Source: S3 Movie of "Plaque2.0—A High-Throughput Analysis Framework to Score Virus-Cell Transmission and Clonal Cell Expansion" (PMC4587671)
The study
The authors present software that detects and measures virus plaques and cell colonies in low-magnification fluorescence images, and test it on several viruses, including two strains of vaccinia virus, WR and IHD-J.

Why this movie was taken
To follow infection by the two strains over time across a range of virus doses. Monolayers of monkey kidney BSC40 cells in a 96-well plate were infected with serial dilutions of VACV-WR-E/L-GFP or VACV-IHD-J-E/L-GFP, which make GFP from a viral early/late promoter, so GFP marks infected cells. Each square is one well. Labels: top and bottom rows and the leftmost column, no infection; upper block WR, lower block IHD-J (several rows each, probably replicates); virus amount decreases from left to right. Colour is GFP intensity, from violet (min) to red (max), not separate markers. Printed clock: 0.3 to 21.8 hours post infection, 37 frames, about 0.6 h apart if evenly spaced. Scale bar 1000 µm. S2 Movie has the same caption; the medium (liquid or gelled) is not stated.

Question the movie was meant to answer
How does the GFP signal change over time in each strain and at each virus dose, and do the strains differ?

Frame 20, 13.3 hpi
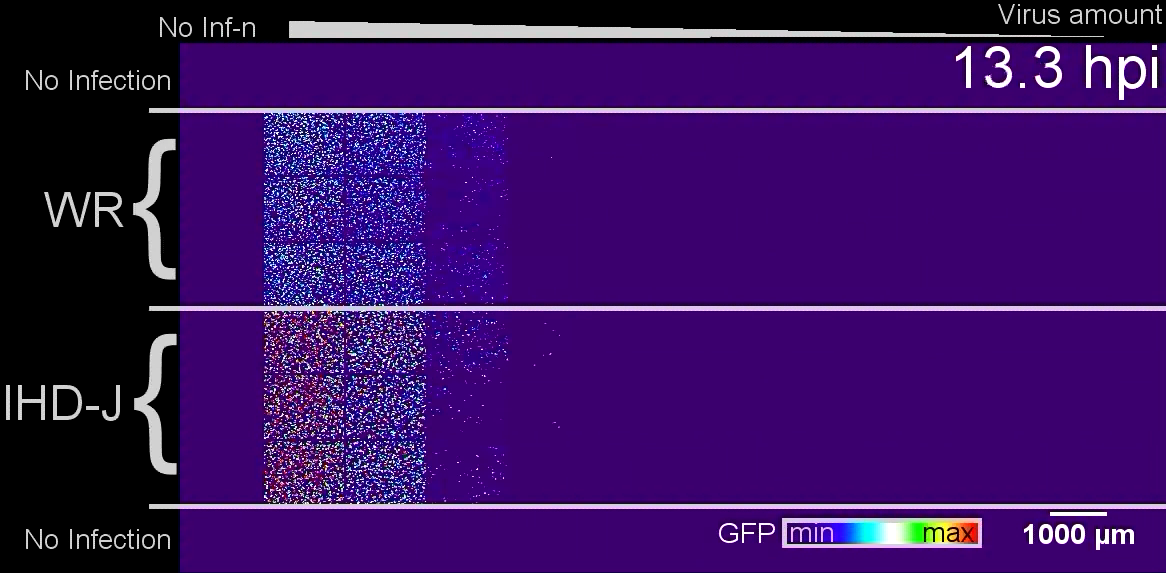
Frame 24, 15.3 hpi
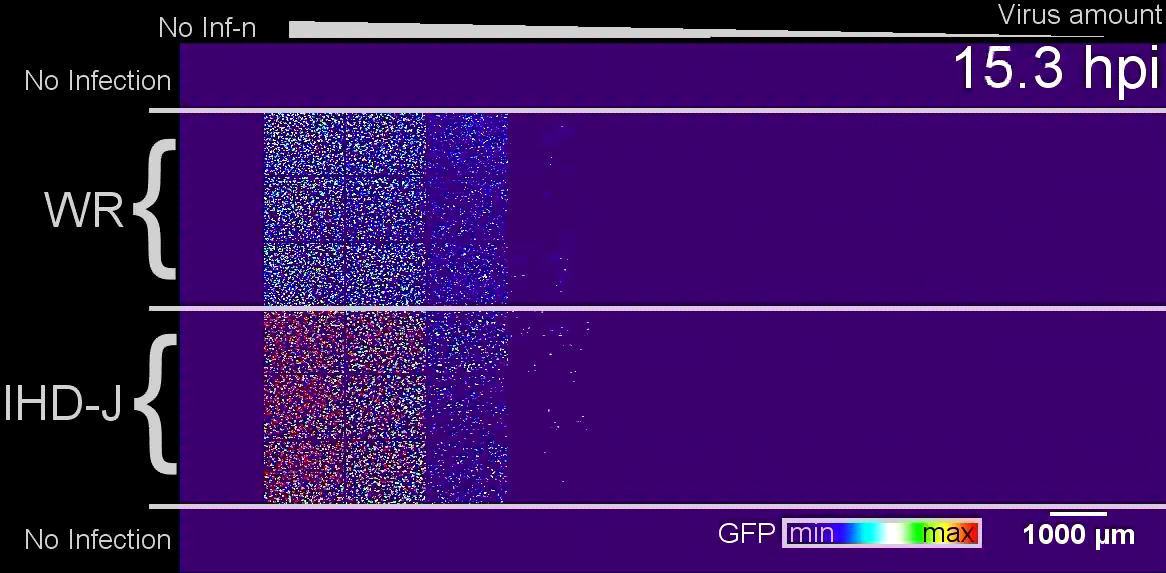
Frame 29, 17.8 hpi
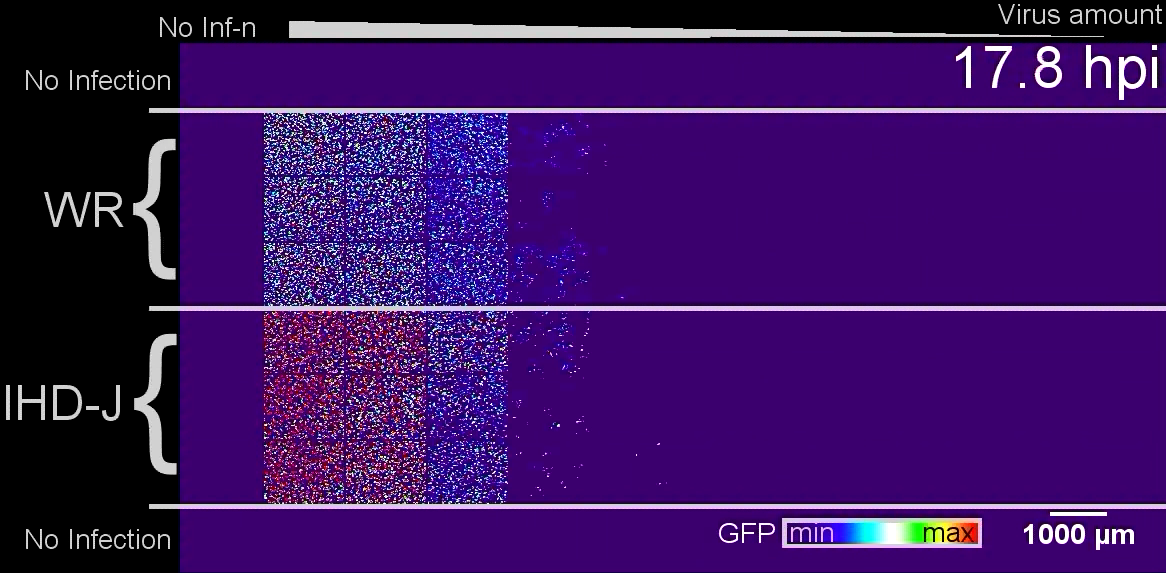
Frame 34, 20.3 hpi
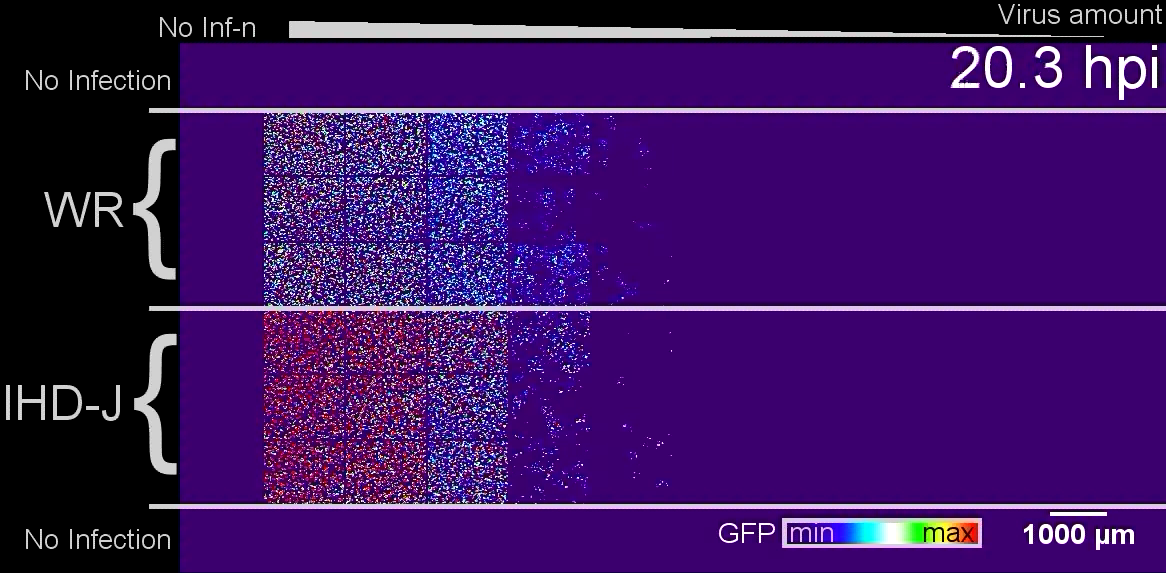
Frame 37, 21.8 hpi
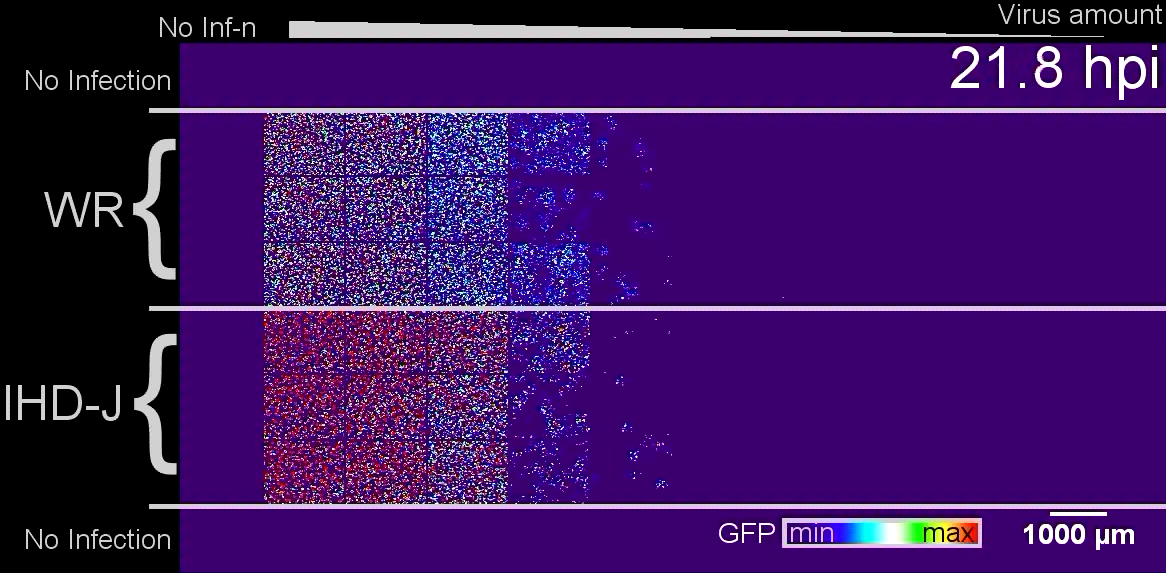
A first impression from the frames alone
The dimmer strain, WR, shows earlier and broader dim patches around its founders. WR fourth-dose wells develop broad, weakly GFP-positive patches from about 15.3 to 16.3 hpi. IHD-J wells at that time mostly hold discrete bright cells, and their companions become evident from about 17 hpi. By the end WR has more weakly positive area. Reporter strength therefore does not predict spread: if WR makes less GFP per cell, its newly infected neighbours should be harder to detect, so its true lead could be larger than seen. From established knowledge, IHD-J releases much more enveloped virus, while cell-associated virus and actin tails serve transfer to neighbours. A trade-off, with WR keeping virus on the cell surface and passing it on locally while IHD-J sheds it, is an inference. More unseen WR founders would also explain the pattern.

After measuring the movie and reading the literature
Early WR patches mark cells compression hid
All but one of the weak patches that seem to appear early in wells of one vaccinia strain lie over dim infected cells already visible three hours before in the paper's still image, and that strain began with about twice as many infected cells, so this movie cannot show that it spreads faster.

Two vaccinia strains were followed as they lit up monkey cells. The first reader saw dim patches form earlier and more broadly in WR, the strain with the weaker reporter, and suggested faster local spread.

The test that would settle this, counting neighbours per founder in raw data, cannot be run here: cells in this movie are about one pixel wide.

The area difference is real but uneven. In fourth-dose wells at 17.3 h, signal area was 24.6, 2.9 and 43.2% for WR and 18.9, 4.0 and 2.1% for IHD-J, so WR leads in two of three wells. By the end WR covers more on average in both doses.

The look of the early patches misleads. They are flat rectangles with a cut-off at a multiple of 16 pixels, as video compression makes, although a second alignment test was not clear. The paper's still of the same plate at 12.3 h shows many dim WR cells, where the movie frame with the same clock shows one speck. Of the WR patches at 15.3, 15.8 and 16.3 h, 6 of 7, 8 of 8 and 8 of 8 lie over a cell visible in that still; shifted controls give 2.6, 3.2 and 4.3. So these patches mark places already infected three hours before. Still cells were picked by eye, and compression as the cause is inferred.

WR also started ahead: Fig S4D, read by eye, gives about 0.09 against 0.04 infected in the fourth dose. But founder number is not the whole account. My digitised counts are close (56 against 51), and the WR well with 8 cells ends with more area than IHD-J wells with 14 and 13.

Does WR spread faster per founder? S2 Movie is not decisive. Across 9 WR and 7-8 IHD-J plaques, the median time from founder to a 100 µm focus is always shorter in WR. At equal sensitive thresholds the difference is not significant (p=0.25 and 0.53; p=0.20-0.42); at strict thresholds p is 0.023-0.034, and with a higher threshold for brighter IHD-J 0.028-0.088. These are many looks at four wells.

The first reader's faster-spread idea is therefore neither shown nor excluded. Its own caveat, unseen WR founders, has the best support for this movie. The trade-off with virus release is untested here and already raised in print (PMC3605287). What is left is a modest, testable lead: a shorter founder-to-neighbour interval in WR.

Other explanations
1. WR truly passes virus on sooner (about 30%, may coexist). FOR: the S2 median time from founder onset to a 100 µm focus is shorter in WR at every threshold tried. With colour deviation: 3.5 against 7.25 h (p=0.034) and 3.0 against 8.25 h (p=0.023) at the two strictest, 3.5 against 6.25 h (p=0.074) in the middle; at the strictest, 100-200 µm takes 5.0 against 6.0 h (p=0.032). With a strain-scaled threshold (low for WR, at least about twofold higher for IHD-J), 2.5-3.0 against 6.0 h, p=0.028-0.088. Scaling thus strengthens, not removes, the difference. AGAINST: equal sensitive thresholds give 4.0 against 5.25 h (p=0.25) and 5.5 against 6.5 h (p=0.53), 100-200 µm 5.5 against 5.5 h (p=0.79) in the middle and slower in WR at the two lowest (4.0 against 3.0, 4.0 against 3.5 h); equal LUT thresholds give p=0.20-0.42. No correction for many thresholds; plaques come from 2 wells per strain, one liquid and one gel, some at edges. Scaling factor is assumed: my colour inversion of the compressed S3 gave no usable brightness ratio.
2. Pure codec artefact with no cells beneath (about 3%). AGAINST: 6/7 and 8/8 patches over still cells.
3. Uneven seeding or swirl (minor, untested). WR wells differ threefold (25/8/23).
4. Trade-off of release against local spread, or any A34/actin mechanism: untested. S1 Fig shows IHD-J supernatant virus at 15-21 h with WR near zero, but no local cost.

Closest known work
Nearest, PMC3605287 (opened): A34 K151E, the IHD-J allele, raises released virus about 50-fold in a WR background, and the discussion cites speculation that high release comes 'to the detriment of cell-to-cell transmission'. Same: the trade-off idea. Differs: allele-matched viruses; no founder-aligned WR/IHD-J imaging in passages read.
PMC3709573 (opened): WR spreads one cell every 1.2 h; IHD-J virions induce actin tails normally.
PMC10269806 (opened): IHD-J makes about 100 times more extracellular virus than WR.
PMC7800600 (opened): IHD-J A34 changes placed in another strain raise release.
PMC3187608 (abstract only): commentary on rapid plaque growth.
Left as new: only the untested possibility of a shorter WR founder-to-neighbour interval.

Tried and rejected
Edge alignment of thresholded masks to 4/8-px grids: not clearly above chance. Linear radius growth per S2 plaque: overlapping, WR 12-26, IHD-J 14-21 µm/h. Keyframe refresh as the cause: frame-to-frame change rises alike in both strains with a shared jump at frames 30-31. Brightness ratio by colour inversion in S3: unusable, not monotonic in time. My earlier claim that replicate wells follow founder order was too strong and is withdrawn: WR well 1 has more digitised cells than well 3 but less area. My earlier view that reporter scaling explains the S2 difference is also withdrawn.

